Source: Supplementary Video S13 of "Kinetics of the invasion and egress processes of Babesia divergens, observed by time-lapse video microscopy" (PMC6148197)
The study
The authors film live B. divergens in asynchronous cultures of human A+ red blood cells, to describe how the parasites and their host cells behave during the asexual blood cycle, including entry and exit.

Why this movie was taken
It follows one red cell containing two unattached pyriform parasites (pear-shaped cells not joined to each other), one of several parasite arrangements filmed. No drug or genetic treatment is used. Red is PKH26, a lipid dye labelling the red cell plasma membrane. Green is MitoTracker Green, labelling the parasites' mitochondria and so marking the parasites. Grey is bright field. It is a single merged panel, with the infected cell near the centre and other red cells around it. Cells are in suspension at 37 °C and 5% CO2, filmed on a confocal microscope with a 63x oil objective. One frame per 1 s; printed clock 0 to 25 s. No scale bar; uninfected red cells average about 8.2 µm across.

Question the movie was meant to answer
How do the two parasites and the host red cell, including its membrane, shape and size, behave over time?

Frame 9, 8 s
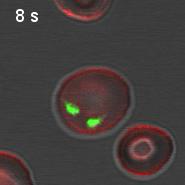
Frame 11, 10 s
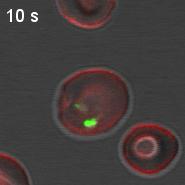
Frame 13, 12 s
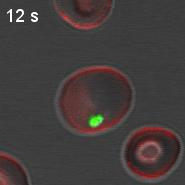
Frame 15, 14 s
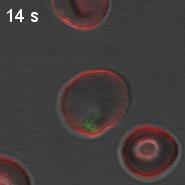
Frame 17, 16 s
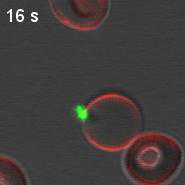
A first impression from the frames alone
Two unattached parasites converge on one membrane site and seem to leave in single file through a shared exit. Seen: the parasites rest well apart until 7 s. One then turns and moves toward its companion (8-9 s) and fades inward (10-12 s). At 13 s a bright labelled mass with a dimmer patch behind it sits at one place on the rim. At 16 s a labelled mass is at the surface. At 17 s there is a mass outside, a thin strand and a labelled patch on the rim. At 18 s one dark body is clear of the host and one is against its surface. Inference: physically separate parasites may gather at one place, so that the second uses the opening made by the first. That differs from two parasites each breaching the membrane on its own, and could explain why exits fall within about two seconds of each other. The missing parasite was out of section at 11-12 s, so the meeting is reconstructed, not watched. A thin strand with a labelled patch on the rim also fits a parasite squeezed through a narrow pore.

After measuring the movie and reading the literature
Two parasites leave one side; shared door unproven
In one red cell, two separate Babesia parasites draw closer and then leave within a second or two from roughly the same side, but the film shows neither a meeting nor a shared hole, and the paper already reports parasites leaving one after another from the same side.

Babesia divergens lives free in the red cell cytoplasm, and parasites sharing a cell often leave within seconds of each other. The first reader proposed that two unattached parasites gathered at one membrane site and left in single file through one opening. This is one cell; no other opened movie contains an unattached pair.

The needed tests come first. Whether the 13 s contact and the 16-17 s exit are the same membrane point cannot be decided: the bearing swings from about 263 to 120 degrees, the label is back inside at 15 s, and the host jumps. I tried to recover its rotation from the membrane pattern; the method worked on a synthetic turn but was ambiguous on the film. No hole is imaged, and saturated green cannot count parasites.

What is seen is an approach. The gap falls from 35 px at 7 s to 24 px at 9 s because the left parasite moves. Once unlabelled, it remains visible in bright field at 10-12 s, above controls, about 15-18 px from its companion, with no further closing. At 13-14 s its position is marginal, perhaps away from the rim. A meeting is therefore neither shown nor excluded.

The exits are on roughly one side. A mass sits on the upper-left rim at 16 s; at 17 s it is outside, with green on the nearby rim only; at 18 s there are two bodies, one clear and one at the rim. Both paths run back to bearings 111-117 degrees. But a strand and rim patch also fit one parasite pinched in the membrane, as in S9, and two neighbouring breaches remain possible.

Close timing needs no shared door. The host loses its halo and becomes small and round by 15 s, before any parasite is seen outside, while a neighbour keeps its halo. Published work places permeabilisation about a second before escape. Against this reading, one bright-field patch darkened rather than cleared, and an exit out of plane at 14 s cannot be ruled out.

Across five other movies, two show one-sided exits (S7, S10) and three do not (S6, S8, S9). The paper names these categories but says of S13 only that both exit. What is left is one further example in an unattached pair. The shared pore remains untested, and interest is low.

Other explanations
(1) Shared pore, second parasite following the first: ~0.2. For: dark spot behind the mass on the same bearing (161 vs 162 deg); mass, strand and rim patch aligned at 17 s; one back-extrapolated body 7 px from the patch. Against: no opening seen; dark spot marginal; membrane point not traceable. 
(2) The 17 s strand and patch are the tail of a single parasite pinched in the membrane: ~0.4. For: S9 shows an exiting body with a green strand to the rim for several seconds; S8 shows a membrane tether. Against: another body is at the rim 1 s later. 
(3) Two separate breaches close together: ~0.3. For: the 18 s bodies lie at bearings ~92 and ~138 deg; S6, S8 and S9 show separate exits. Against: no second labelled site at 17 s; both paths run back to 111-117 deg. 
(4) Both emerge together as one mass at 16-17 s: ~0.15. For: green sums 21.3k and 19.3k are near the pair total of 24.8k. Against: saturation, and one visible blob reached 16.3k at 12 s. 
(5) The 13 s mass is one parasite and the other is elsewhere: ~0.45. For: the missing body was still ~17 px away at 12 s, with marginal candidates off the rim at 13-14 s. Against: dim second patch and larger area at 13 s (236 vs 161 px); 1 s is enough to travel 17 px. 
Rival 2 can be true together with 1 or 3, and 5 concerns the meeting, so the figures do not sum to 1.

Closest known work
PMC6148197 (source, opened): nearest. Same: live B. divergens leaving in succession from one side (Fig. 4b, S7). Differs: tetrad merozoites, not an unattached pair; pore reuse not claimed. 
PMC12872469 (opened by passages) and preprint PMC10002801 (opened by passages): deformation, rounding with permeabilisation, then motile escape from a red cell that stays intact. Same: order of events and short lag. Differs: passages read do not say whether parasites share an exit site. 
PMC7565898 (opened by passages): development of intraerythrocytic forms, including unattached ones; no exit-site data in the passages read. 
PMC5824807 and PMC3323635: only search openings seen, not opened. 
LEFT AS NEW: only that one unattached pair (1 cell) approached in projection and then exited from about the same side.

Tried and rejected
Counting by green intensity: saturated. Linking 13 s contact to 16-17 s exit by bearing: host moves and may rotate. Recovering rotation from the membrane pattern: works on a synthetic 60 deg turn, but ambiguous at 14-17 s, and even calm frames have near-equal rival peaks. Dark-spot search along the rim: many fringes, so the 16 s spot is weak. Ellipse fits at 9-10 s and 16 s are unreliable and not used for size. Earlier wording that the interior 'clears' at 11-13 s is withdrawn: red haze falls but the bright-field patch darkens. Earlier wording that the out-of-focus traces do not favour an approach is also withdrawn: at 10-12 s they are above control and the gap is smaller than at 9 s. Searches for a shared exit opening found nothing closer.

